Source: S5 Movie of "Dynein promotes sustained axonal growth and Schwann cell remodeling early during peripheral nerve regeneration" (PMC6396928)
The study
The authors use a laser to cut ventral motor nerves completely in living larval zebrafish, 5 days after fertilization, film the cut nerves over the following hours, and compare wild type siblings with motor protein mutants.

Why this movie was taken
It is one of a set on the cytoskeleton of motor axons after the cut. The larva is a dync1h1 -/- mutant, lacking the dynein heavy chain. Its motor neurons carry mnx1:Gal4; UAS:lifeact-GFP-v2a-EB3-RFP: lifeact-GFP (green) labels actin and EB3-RFP (shown magenta) labels microtubules. Single panel, probably maximum intensity projections. In the matching figure magenta arrowheads mark microtubules and green ones mark actin; the movie's arrowheads probably follow this. The printed clock runs from 469 to 754 min, probably counted from the cut, though this is not stated. Frame interval and scale are not given for this movie.

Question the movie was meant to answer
How do actin and microtubules behave over time in cut motor axons that lack the dynein heavy chain?

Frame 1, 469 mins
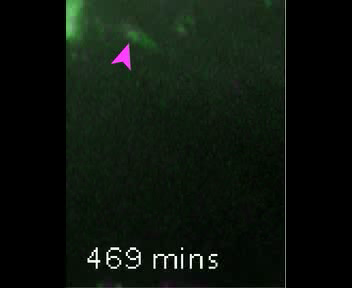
Zebrafish motor axons run from the spinal cord to trunk muscle, and after a complete cut each surviving proximal stump must build a new growth cone. In growth cones generally, actin drives filopodia and lamellipodia that explore, while microtubules, plus ends outward, follow and consolidate a chosen path into axon shaft. Dynein walks toward minus ends, carrying injury signals and cargo to the cell body; in cultured neurons it also counters the myosin II forces that make axons retract (PMC4491617). This mutant lacks the heavy chain, the motor subunit itself, although zebrafish dync1h1 mutants start life with wild type maternal protein (PMC2880287), so a trace of motor may remain. The movie probes whether actin protrusion and microtubule entry stay coordinated without it.

At 469 min, probably nearly eight hours after the cut, regrowth here is sparse. One short, slender lifeact-rich process reaches into the otherwise almost empty territory, near a much brighter actin-rich structure that is probably the nerve stump. A faint EB3-RFP signal overlaps the inner half of this process, where the arrowhead points, while its outer half shows lifeact alone. Microtubules have therefore probably entered the sprout behind leading actin, the usual order. Small lifeact-positive patches nearby could be other sprouts or axon remnants. A single frame cannot show whether the process is growing, stalled or retracting.

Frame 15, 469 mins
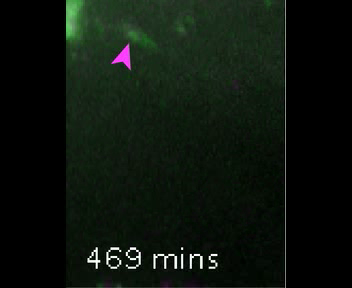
The motor axons show no change here, and none should be read into it: the clock still says 469 min, so this is almost certainly the same time point held on screen. The lifeact-rich process keeps the same length, angle and tip, and the bright probable stump and nearby actin patches also stay put. That stillness is therefore not evidence that the process has stalled or that its actin is unusually stable without dynein.

EB3-RFP remains a faint patch over the inner half of the marked process and stays at background in its outer half, so actin leads and microtubules, or at least EB3, lie behind it. A second faint EB3-RFP speck, far out in the otherwise empty territory, has no visible connection to an axon, so I would not call it microtubule growth. Whether actin and microtubules extend together, or one advances or withdraws without the other, can only be judged once the clock moves.

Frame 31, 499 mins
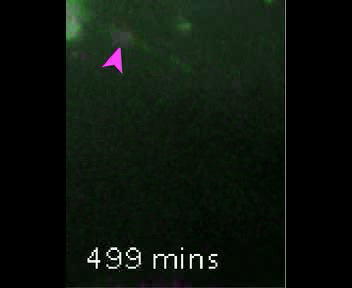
The cut motor axon joins up a sprout and then loses most of its visible actin, while its microtubules stay behind in it. By 484 min the lifeact-rich process is joined to the bright structure by a continuous actin-rich strand, which supports reading them as a sprout and its stump. EB3-RFP lies within the middle and outer part of that strand, just short of the bright tip, and a separate lifeact spot sits farther out on the same line. By 499 min the strand has nearly vanished, leaving a faint, broken actin trace. The stump and a neighbouring actin patch remain visible, so a general loss of focus is unlikely, though the thin process may have tilted out of the imaged volume.

EB3-RFP does not vanish with the actin: a patch remains at the arrowhead, only about a tenth closer to the stump than at 484 min, though compression blurs its outline. Microtubules had therefore probably entered this sprout, and its actin thinned or disassembled around them. Entry alone did not keep the actin in place, which fits a failure of consolidation, but one cycle without a wild type comparison cannot tie that to dynein.

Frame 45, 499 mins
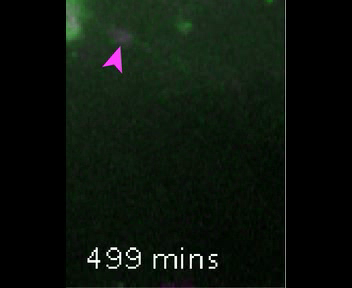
The axon gains and loses nothing here, since the clock holds at 499 min. As the same image settles, it confirms a compact EB3-RFP patch at the arrowhead's tip, clear of the stump and more than halfway along the path of the former sprout, with little lifeact over it. Microtubules therefore probably still occupy the sprout's path after most of its detectable actin has gone. The actin may have disassembled around them, or a thin process may simply be too dim or out of focus to show. EB3 binds growing plus ends but, when abundant, also coats the microtubule lattice, so a diffuse patch does not show active growth.

The broken actin trace farther out is barely above background, yet it lies where a separate lifeact spot sat at 484 min, so a thin remnant of the process may survive there. The next time points should show whether actin re-forms ahead of these microtubules or they withdraw too.

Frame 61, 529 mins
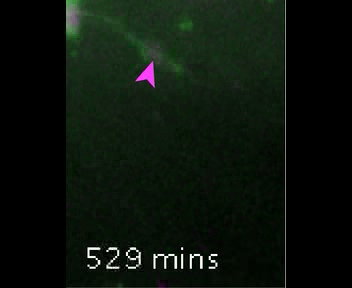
The axon sends its process out again, and microtubules move outward within it. By 514 min a continuous lifeact strand runs from the stump, and the EB3-RFP patch lies partway along it, about 1.7 times as far from the stump as at 499 min, with a weak tail tapering back toward the stump. Actin continues beyond the patch, so it leads, as in growth cones generally. By 529 min the patch holds its place at nearly the same strength, while the strand bows near the stump and its bright actin end draws back by about a fifth, closer to the patch, leaving at most a faint trace beyond.

Microtubules can therefore probably enter new sprouts without dynein heavy chain, and over this step they are steadier than the actin end. The EB3-RFP tail is too weak to show continuous microtubules, so the patch could be a short microtubule bundle or pooled EB3 in a swelling, with thinner microtubules undetected. Because the strand returned within one 15-minute step along a similar path, the loss at 499 min may partly have been the process leaving focus.

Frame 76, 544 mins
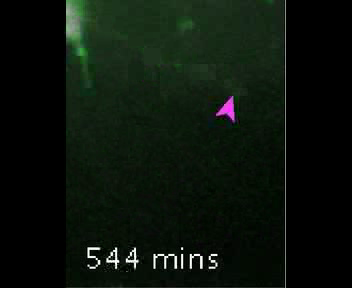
The cut axon extends one process and sends out a second. The longer strand becomes so thin that compression nearly hides it, but faint lifeact persists along its path and now appears well beyond its 529 min end, near the arrowhead. It has therefore probably lengthened by about half, not been abandoned, though part of its dimming may be lost focus. Meanwhile a bright, short actin process extends from the stump at a steep angle to the old path, through the place where a small actin spot sat before. Actin assembly therefore still works without dynein heavy chain, in two directions at once.

The compact EB3-RFP patch disperses, leaving at most a weak, spread-out signal along the middle of the longer process. The arrowhead now marks the far lifeact end, beside a faint EB3-RFP speck. That speck has kept the same place and strength since 469 min, before any visible process reached it, so it is probably not newly arrived microtubules. Actin probably still leads, with microtubules spread thinly behind it, but this signal is too close to background to exclude a few thin microtubules farther out.

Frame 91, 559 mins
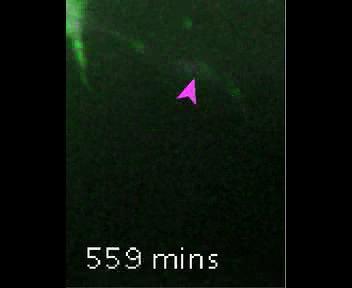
The cut axon keeps its long, thin process, and its microtubules gather into a patch farther along it. At 544 min the settled image shows a dim strand reaching the arrowhead, with weak, diffuse EB3-RFP along its middle and lifeact at its end. By 559 min EB3-RFP forms a more compact patch about two-thirds of the way to the tip, roughly a fifth farther from the stump than the centre of that diffuse signal. The distal lifeact spot remains in about the same place, so actin still leads.

The arrowhead drops back to this patch, but its previous target was an EB3-RFP speck that had not moved since 469 min, so its jump is poor evidence of microtubule retreat. Microtubules may instead have grown or been carried outward behind a stalled actin tip. EB3 pooling in a swelling could look similar, and the signal is barely above background. The steep second sprout brightens with little lengthening, so the axon maintains two actin-rich branches, with microtubules detectable beyond the base in only one.

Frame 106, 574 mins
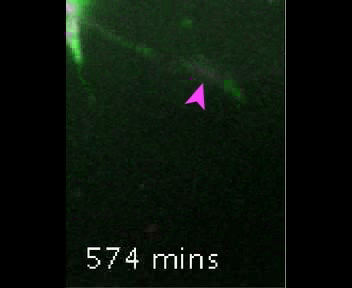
The longer process holds its reach while its microtubules keep their ground and may edge farther out. The EB3-RFP patch at 574 min stretches slightly farther out than at 559 min, narrowing its gap to a distal lifeact segment that brightens but ends in about the same place. Actin still occupies the tip, but actin and microtubules have not advanced together: microtubules close in behind a stalled actin tip without detectably entering its end. The lifeact strand near the stump is also clearer, supporting one continuous process. The outward shift is small and faint enough that EB3 moving within a swelling could explain it.

The steep sprout keeps its faint outer end, but its bright actin is now confined to its base, so its distal half is probably thinning. Stronger EB3-RFP overlap in the stump may mean more microtubules there, though the whole stump is brighter, so a focus shift is equally possible.

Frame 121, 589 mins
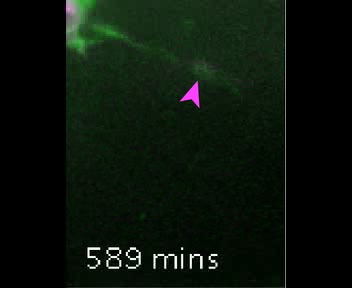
The cut axon withdraws its steep sprout and shifts visible actin back toward the stump. At 574 min that sprout still had a fine lifeact-rich end; by 589 min only a short, blunt stub remains, which fits the distal thinning I suspected. Meanwhile lifeact brightens strongly in the first stretch of the longer process, so the axon may be reinvesting actin in one branch, although a changed focal plane could contribute.

The longer process keeps nearly the same reach, but its bright distal actin segment fades to a faint trace. The EB3-RFP patch becomes more compact in almost the same place, now overlapping a lifeact spot, so microtubules held their ground without gaining more. They have not moved into the tip that actin held for at least 30 minutes. Their advance has therefore probably stalled together with the actin tip, but weak EB3 signal could hide thin microtubules farther out.

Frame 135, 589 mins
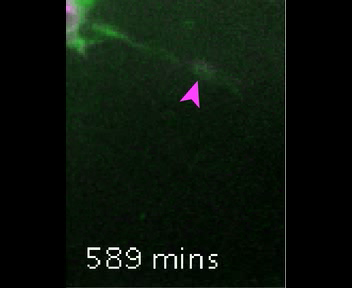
The cut axon does nothing new here, because the clock stays at 589 min and the same time point is being held. The settled image still shows faint lifeact beyond the EB3-RFP patch, ending at about the same place. The dimmer tip noted at 589 min is therefore probably thinner, sparser actin rather than a process that has withdrawn to its microtubules, though a tip drifting out of focus would look the same.

The EB3-RFP patch still overlaps lifeact partway along the process, with no resolvable EB3-RFP trail to the stump or into the tip. The steep sprout remains a blunt stub, which supports its shortening since 574 min. The next time point should show whether the weakened tip collapses back to the microtubule patch or rebuilds its actin.

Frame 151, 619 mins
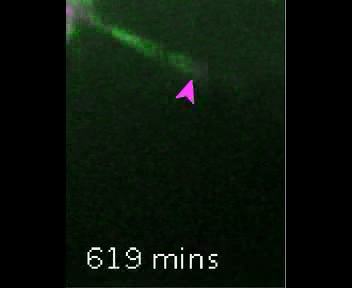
The cut axon loses its actin tip but rebuilds actin along the shaft behind it. At 604 min lifeact brightens and thickens from the stump to beyond the middle of the process, while the faint actin beyond the EB3-RFP patch almost disappears. By 619 min the lifeact-rich stretch has pushed outward to the near edge of the patch, and its first part next to the stump has dimmed. This resembles the actin waves that travel down axons in cultured neurons, but a thickening shaft or one returning to focus could look similar.

Microtubules probably do not advance with this actin. The EB3-RFP patch shifts slightly outward at 604 min, then back by 619 min, though compression blocks blur it. It now marks the visible end of the process, so the weakened tip probably collapsed to the microtubules. Actin supply thus seems intact without dynein heavy chain, while lasting extension still fails. The steep sprout's brief slender spike at 604 min shows it was not finished, as I had implied.

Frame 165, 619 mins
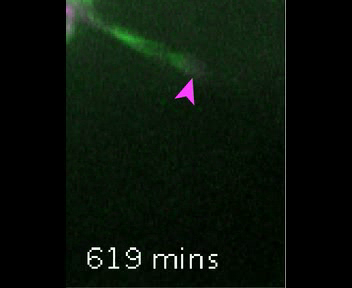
The cut axon does nothing new here, because the clock holds at 619 min, but the settled image clarifies how its cytoskeleton is arranged. The EB3-RFP patch overlaps the fading end of the lifeact-rich stretch, with no clear actin in front of it. This supports my reading that the actin tip was lost and that microtubules, or pooled EB3, now mark the visible end. A growing axon usually has the reverse order, with actin leading, so this end is probably not advancing.

Lifeact peaks partway along the inner half of the process, falls off on both sides, and has a weaker second maximum just behind the patch. The main peak lies farther out than the one beside the stump at 604 min, which fits a travelling actin wave better than even thickening of the shaft, though one step cannot establish it. The neck joining shaft to stump is pale because EB3-RFP is strong there relative to sparse actin, so microtubules probably occupy the process base. A weak EB3-RFP signal continues along the shaft toward the patch, but next to such bright lifeact it could be bleed between channels.

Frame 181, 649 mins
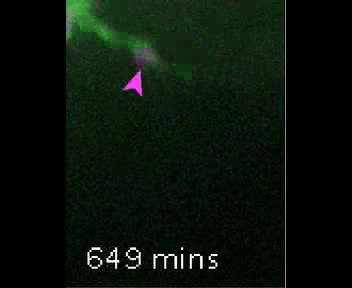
The cut axon holds its reach until 634 min, then withdraws sharply, and its microtubules withdraw with it. At 634 min the lifeact shaft has split into a stretch near the stump and a compact clump against the EB3-RFP patch, which has dropped back only slightly. A thin lifeact trace also reappears beyond the patch, so I overstated the loss of the actin tip at 619 min. By 649 min the EB3-RFP patch has lost about a third of its distance from the stump. Its total signal roughly doubles, and it overlaps the end of a shorter actin-rich shaft.

Depolymerisation alone should dim the patch, so the microtubules were more likely dragged back and bunched, or EB3 pooled in a retracting swelling. In cultured neurons, disrupting dynein weakens axons' resistance to retraction driven by myosin II (PMC4491617); its loss may permit this collapse, though wild type sprouts also retract. Compression blocks beyond the patch blur how far a thin actin process still reaches.

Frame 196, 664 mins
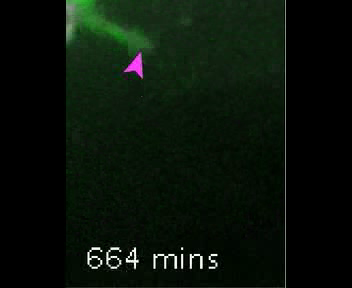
The cut axon completes its withdrawal, and its actin tip now gives way too. The settled 649 min image shows a thin lifeact process extending past the EB3-RFP patch to a small actin tip, itself about a sixth closer to the stump than at 634 min. Actin and microtubules therefore both lost ground in that step, microtubules by the larger share, and actin still led. By 664 min that thin extension is gone, and the visible process, over a third shorter, ends in a blunt actin-rich end near the former patch. A tip that fails once microtubules have dropped back would behave this way, but so would one contraction pulling on both, so the order alone does not show cause.

EB3-RFP is no longer distinct at the end, and the arrowhead has moved with the shortened shaft. Microtubules may have depolymerised or bunched EB3 may have dispersed, but compression blocks cover exactly this spot. The shaft's bend and clump have given way to a straighter, more even lifeact strand, which fits a retracting process under tension, though a changed focal plane could contribute.

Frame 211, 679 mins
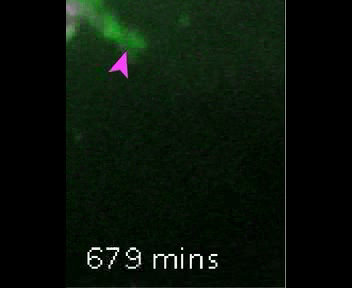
The cut axon keeps withdrawing, slowly now, and its actin gathers in the shortened end while its microtubules probably fall back further. The settled 664 min image shows a pale patch, suggesting EB3-RFP with actin, just behind a small lifeact tip. Microtubules therefore probably had not vanished from the end, as I had suggested they might. By 679 min the tip has drawn back only slightly, but the arrowhead has moved clearly closer to the stump and the pale patch is no longer distinct at the end.

Lifeact is brighter and thicker in the outer half of the process, while the part next to the stump is paler, hinting at EB3-RFP there. Retraction may be compacting existing actin, or new actin may be assembling; a focus change could also brighten it. A faint lifeact bulge angles off the end and could be a new protrusion, but compression blurs it. Actin again occupies the end with few detectable microtubules, so renewed protrusion remains possible but poorly supported.

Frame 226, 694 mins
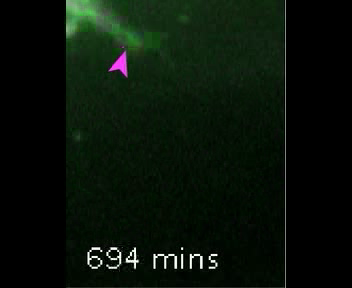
The cut axon stops withdrawing, and its microtubule signal strengthens through the shortened shaft. Between 679 and 694 min the process keeps at least the same reach: its shaft narrows, but lifeact persists at the old end, and a weak lifeact patch, distorted by a compression block, now lies beyond it. The stump and the first stretch beside it brighten strongly in lifeact, through new assembly or a focal shift toward the stump.

A pale streak now runs along the middle of the shaft as far as the arrowhead, and EB3-RFP there is roughly twice as strong as at 679 min. It rises far more than lifeact does, so thinning actin has not simply unmasked it. Microtubules may be spreading back into the shortened process or bunching in it, although a focus change could favour one depth. No EB3-RFP is detectable in the weak lifeact patch beyond. The settled 679 min image shows the bulge near the end as a faint, pale patch at the arrowhead, so it was more likely EB3-RFP in the shaft than the new protrusion I suggested.

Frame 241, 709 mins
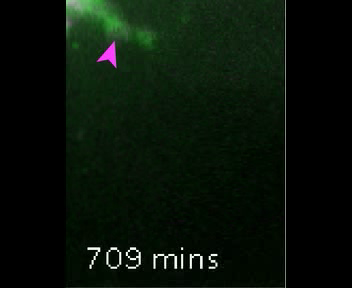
The cut axon gathers its actin into a clump at the end while its main microtubule signal weakens and slips slightly toward the stump. The settled 694 min image shows a faint lifeact extension trailing into a barely visible thread, without detectable EB3-RFP. By 709 min the thread is gone, but lifeact has condensed there into a brighter clump, with a dim gap between it and the shaft. The arrowhead now marks a faint pale patch, EB3-RFP with actin, behind that gap, and a weaker EB3-RFP signal appears in the clump itself.

Microtubules have thus lost some of the ground they seemed to regain, but they may not be absent from the end: the clump could hold a few, or some pooled EB3. Actin probably still assembles or contracts into a clump without dynein heavy chain. The shaft near the stump is thicker and brighter in lifeact. A distant speck fades, so a focus shift may contribute to the gap and to these intensity changes.

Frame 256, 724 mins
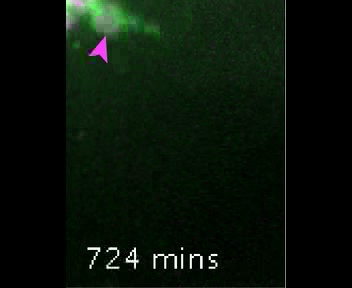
The cut axon's microtubules slip another short step toward the stump and probably bunch there, while actin keeps its forward reach. By 724 min the arrowhead has moved back again, and the pale patch it marks, EB3-RFP over lifeact, is broader and brighter than at 709 min. Microtubule loss alone should dim that patch, so gathering of retracted microtubules, or EB3 pooling in a swollen process base, fits better. The stump also brightens in both markers, however, so a focus shift toward it could explain part of the gain.

The actin clump at the end has given way to a slender lifeact trace with about the same reach or slightly more, lying a little to one side of the old path. The clump was therefore a passing state, not a lasting collapse: actin still remodels into a thin protrusion without dynein heavy chain. Weak EB3-RFP appears in the inner part of this protrusion but is not clear at its outer end, so a few microtubules may follow behind the actin. Compression blocks cover both the patch and the base of this protrusion, so their exact boundary is uncertain.

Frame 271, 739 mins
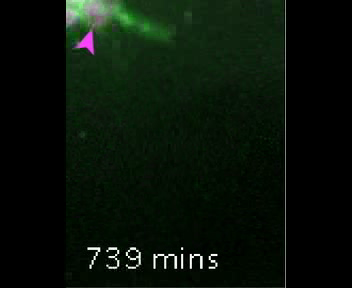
The cut axon pushes its actin out again, and some microtubules accompany it while most EB3-RFP stays bunched at the stump. By 739 min the lifeact-rich process is brighter and reaches modestly farther out than at 724 min. EB3-RFP runs inside it as a thin streak for about two-thirds of its length, and the outermost end is mainly lifeact. The rounded EB3-RFP patch and its arrowhead have meanwhile slipped back to the stump's edge. A focus change could brighten both markers in the process, but would not easily move the patch the other way.

The settled 724 min image shows a compact, rounded EB3-RFP patch at the base of one continuous lifeact process, so that process was probably the shaft's own continuation rather than the offset protrusion I suggested. The rounded shape fits bunched microtubules; in other injured axons, retraction bulbs hold disorganised microtubules, although pooled EB3 could look similar. Actin protrusion and some microtubule entry thus persist without dynein heavy chain, in the usual order with actin leading, but the bulk of the microtubule signal does not move out with them.

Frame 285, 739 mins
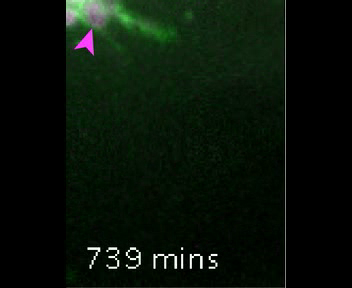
The axon does nothing new while the clock holds at 739 min, but the settled image adds a second branch. A very faint, slender lifeact thread now appears just outward of the rounded EB3-RFP patch, running roughly parallel to the brighter actin process. The brighter process leaves the stump to one side of that patch. The microtubules in the patch may therefore have withdrawn from the process that is now a thread, while actin with some microtubules advanced in a neighbouring branch. The projection could also hide a shared base.

The EB3-RFP patch is compact and sits within the stump, which still fits retracted, bunched microtubules or pooled EB3. The brighter process ends in dense lifeact without detectable EB3-RFP, but a thin EB3-RFP streak fills roughly the inner two-thirds. Actin therefore leads there with microtubules behind it, and no EB3-RFP is detectable in the faint thread.

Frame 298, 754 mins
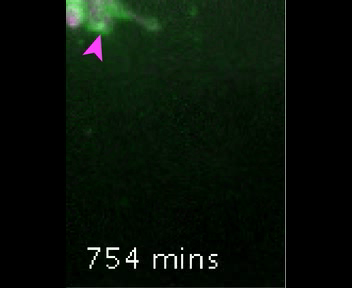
The cut axon gives back its latest actin advance and ends the movie with a rounded, actin-rimmed stump and a thin process. By 754 min the brighter process has shortened by roughly a quarter and thinned to a pale neck with a small lifeact knob, and the faint thread beside it is no longer visible. The advance I described at 739 min therefore did not last. EB3-RFP runs through the neck and into the knob, stronger relative to lifeact than at 739 min, so this branch probably contains microtubules nearly to its end.

At the arrowhead, EB3-RFP now lies within the rounded stump behind a new, bright lifeact rim. The arrowhead's slight outward move probably follows this rim and is not clear microtubule regrowth. Actin may be assembling or contracting around bunched microtubules, as in a retraction bulb, though a focus change could also reveal it.

Over 285 minutes, actin kept rebuilding protrusions without dynein heavy chain. Microtubules entered them too, moving outward until about 574 min and holding until about 604 min, but their main patch then withdrew to the stump. The process ends reaching about as far as it did at 469 min, so it made no net gain. Only wild type comparison can show how much of this failure is dynein-specific.

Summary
A cut motor axon regrows when actin protrudes and microtubules follow to consolidate the new shaft. In this dynein heavy chain mutant, both entered new growth, but the growth was not kept. A slender lifeact-rich process with faint EB3-RFP in its inner half faded by 499 min, leaving an EB3-RFP patch on its path. It reappeared by 514 min, and by 544-559 min reached more than twice as far as at 469 min. The EB3-RFP patch moved outward from 499 to about 574 min, tripling its distance from the stump, while actin usually led. The process held its reach until about 589 min; its actin tip then faded. A second, steep sprout appeared by 544 min and shortened to a stub by 589 min. Actin brightening moved outward along the main shaft at 604-619 min without lasting extension. Between 634 and 664 min both EB3-RFP and the actin tip fell back, and the patch brightened strongly at 649 min. The main patch then withdrew to the stump by 739 min, while actin rebuilt shorter protrusions that also contained some EB3-RFP. At 754 min a rounded, actin-rimmed swelling and a thin process with EB3-RFP remained. The process reached about as far as at 469 min, so ground was lost from the peak, not from the start.

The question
The movie answers partly. Without dynein heavy chain, actin stays dynamic and keeps forming protrusions. Microtubules probably enter them and can advance for over an hour, but most do not hold their position. The best evidence is EB3-RFP inside the process at most time points, the outward move of its patch from 499 to about 574 min, and its stepwise withdrawal from 604 to 739 min. Actin usually leads, but at 619 min the patch marked the visible end. In the wild type companion movie, by contrast, the EB3-RFP arrowhead holds or moves outward at nearly every step from 560 to 665 min, behind persistent actin-rich branches. That fits a need for dynein in sustaining growth, but it compares single nerves at unstated scales. Weak EB3-RFP, possible channel bleed, compression, focus changes and overlapping branches limit confidence. Residual maternal dynein (PMC2880287) or general ill health of the mutant larva could also affect the result.

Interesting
First, at 754 min lifeact rims EB3-RFP in the arrowed swelling and apparently in its neighbour. These could be retraction bulbs with bunched microtubules inside an actin cortex, or cell-filling EB3 pooled in swellings. My confidence is low to moderate. Imaging EB3 comets alongside a tubulin label would separate these.

Second, the process returned along nearly the same path by 514 min, and actin refilled that direction at 604-619 min. Surviving thin membrane or a guiding substrate, such as Schwann cells, could explain this; so could focus. My confidence is low. A membrane reporter with labelled Schwann cells, in deeper image stacks, would test it.

Third, at 649 min the EB3-RFP patch lost about a third of its distance from the stump while its signal roughly doubled, and the actin tip lost about a sixth; the actin tip then lost over a third by 664 min. Microtubule support may set how long a protrusion lasts, or one contraction may pull both back. The two overlap in time, so the order is only suggestive and the cause is open. Mild microtubule stabilisation or myosin II inhibition, in mutants and wild type siblings, could distinguish these.

